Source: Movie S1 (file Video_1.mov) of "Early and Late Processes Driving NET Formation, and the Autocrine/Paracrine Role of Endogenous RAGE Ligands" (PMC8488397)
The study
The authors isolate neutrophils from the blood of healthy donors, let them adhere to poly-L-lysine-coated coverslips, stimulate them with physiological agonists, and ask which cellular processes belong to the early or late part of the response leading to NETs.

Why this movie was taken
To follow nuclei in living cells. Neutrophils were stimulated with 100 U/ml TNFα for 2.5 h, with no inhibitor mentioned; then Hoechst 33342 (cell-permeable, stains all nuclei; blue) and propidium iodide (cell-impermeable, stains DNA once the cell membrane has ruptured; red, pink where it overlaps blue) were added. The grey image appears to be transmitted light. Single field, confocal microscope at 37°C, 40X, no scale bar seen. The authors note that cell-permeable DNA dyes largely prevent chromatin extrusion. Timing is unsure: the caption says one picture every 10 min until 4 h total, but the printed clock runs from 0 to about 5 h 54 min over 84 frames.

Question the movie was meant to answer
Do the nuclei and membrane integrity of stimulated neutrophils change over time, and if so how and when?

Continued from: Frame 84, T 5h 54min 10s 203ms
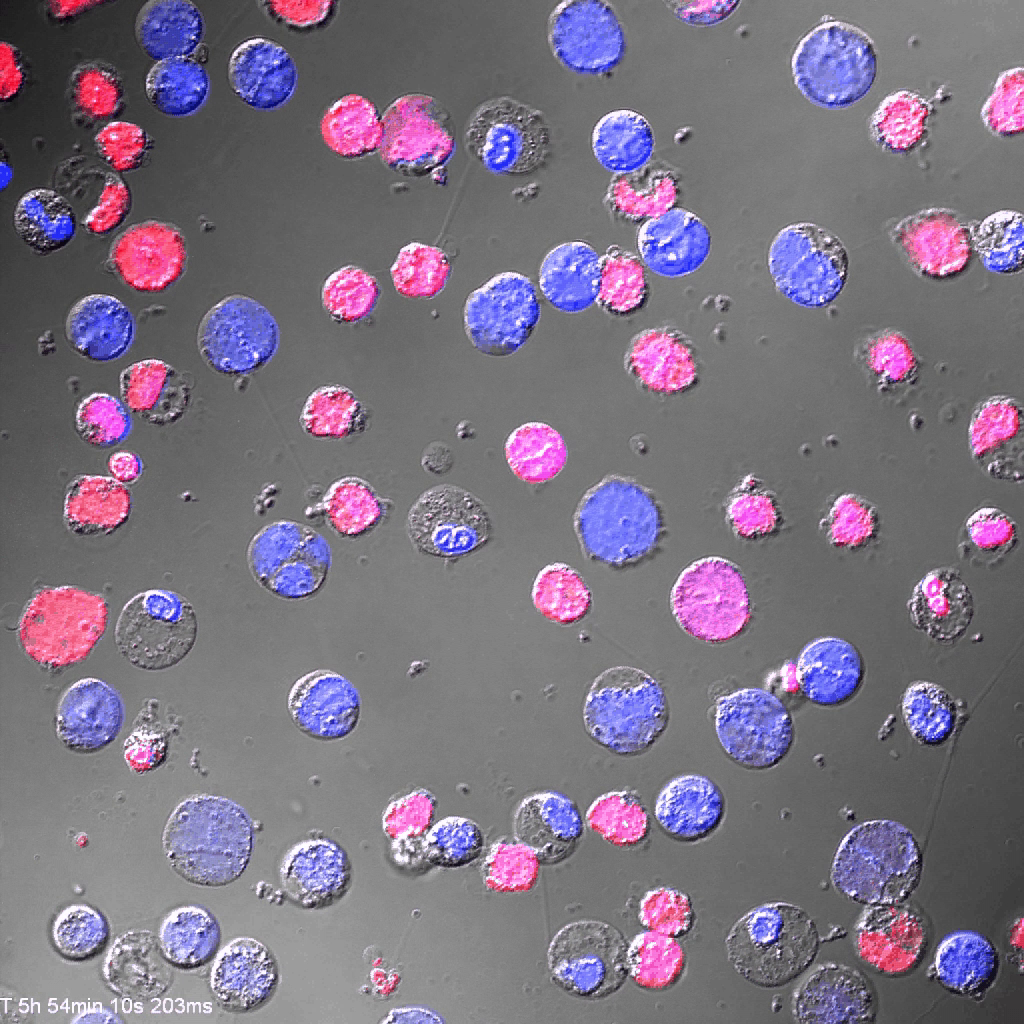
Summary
TNFα-stimulated neutrophils passed from motility to nuclear disassembly to membrane rupture, each at its own time. At clock 0, after 2.5 h of TNFα, most cells were spread or elongated, with pliable, often lobed nuclei that excluded propidium iodide. Crawling slowed steadily over the first 35 min as cells lost their polarized shapes. By 50–59 min the first nuclei lost their lobes, and one cell then ruptured. From 1 h 13 to 2 h 41 many cells followed: chromatin expanded until it filled much of the cell, over about 10 min in the fastest and 40 min or more in others, probably after the nuclear envelope failed and granule proteases loosened the chromatin. Sealed, swollen cells accumulated and ruptured one by one, from minutes to nearly four hours later. By 5 h 54 roughly half the cells were propidium iodide-positive. Their DNA usually contracted and stayed cell-sized, so the movie fits NET-type lysis without visible NET extrusion, perhaps because Hoechst restrains release. A few cells kept compact or shrinking nuclei, and at least two ruptured without decondensing.

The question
Yes, both change, and in most cells the nucleus changes first. At 0 and 18 min most nuclei are lobed or deformed by motility, and membranes hold. At 58 min 49 s one sealed cell has an expanded nucleus and another has just ruptured. At 2 h 41 many swollen nuclei exclude propidium iodide, and at 5 h 54 many of those cells admit it. In 24 cells that swelled and then stained, dye entered a median of about 1.9 h after half-maximal swelling (3 min to 3.8 h). Some cells instead rupture with incompletely expanded or still-lobed nuclei, so the order is not universal.

The movie answers sequence clearly but cause and timing only partly. It has no unstimulated control, dyes or light may contribute to death, the envelope is not labelled, the clock conflicts with the caption, and its frame interval lengthens from about 2 to 7 min.

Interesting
1. Chromatin expansion seems to stop at or soon after rupture in some cells. Crescent- and wedge-shaped propidium iodide-positive nuclei at upper left and upper centre never fill their cells and shrink slightly by 5 h 54. In contrast, a slowly leaking cell at the right edge seems to keep expanding as dye seeps in before 2 h 13. Expansion may need retained proteases or ions, so the size of the leak could matter. I am moderately confident; permeabilizing cells to different degrees at defined stages while tracking chromatin area would test it.

2. Swollen cells can stay sealed for hours, such as the broad one near the centre, swollen by 1 h 52 and unstained at 5 h 54, whereas the first two rupture within minutes. Rupture may need its own trigger, such as a pore-forming protein or cortical weakening. Swelling pressure is an alternative: in PMA-stimulated neutrophils, smaller cells burst sooner once filled (PMC6138659). Here the cells that ruptured within about an hour tended to have smaller chromatin areas, though early rupture also cuts expansion short. I am confident of the delay, not its cause; gasdermin D inhibition or cortical actin imaging, with timed dye entry and cell volume, would test it.

3. Several broad cells never decondense; after about 3 h 33 some of their nuclei become rounder and about 40% smaller. They may be a resistant or slower subset, or be turning to apoptosis. I am unsure; longer imaging with a caspase reporter and annexin V, followed by staining for maturity markers, elastase and citrullinated histone, could distinguish these.

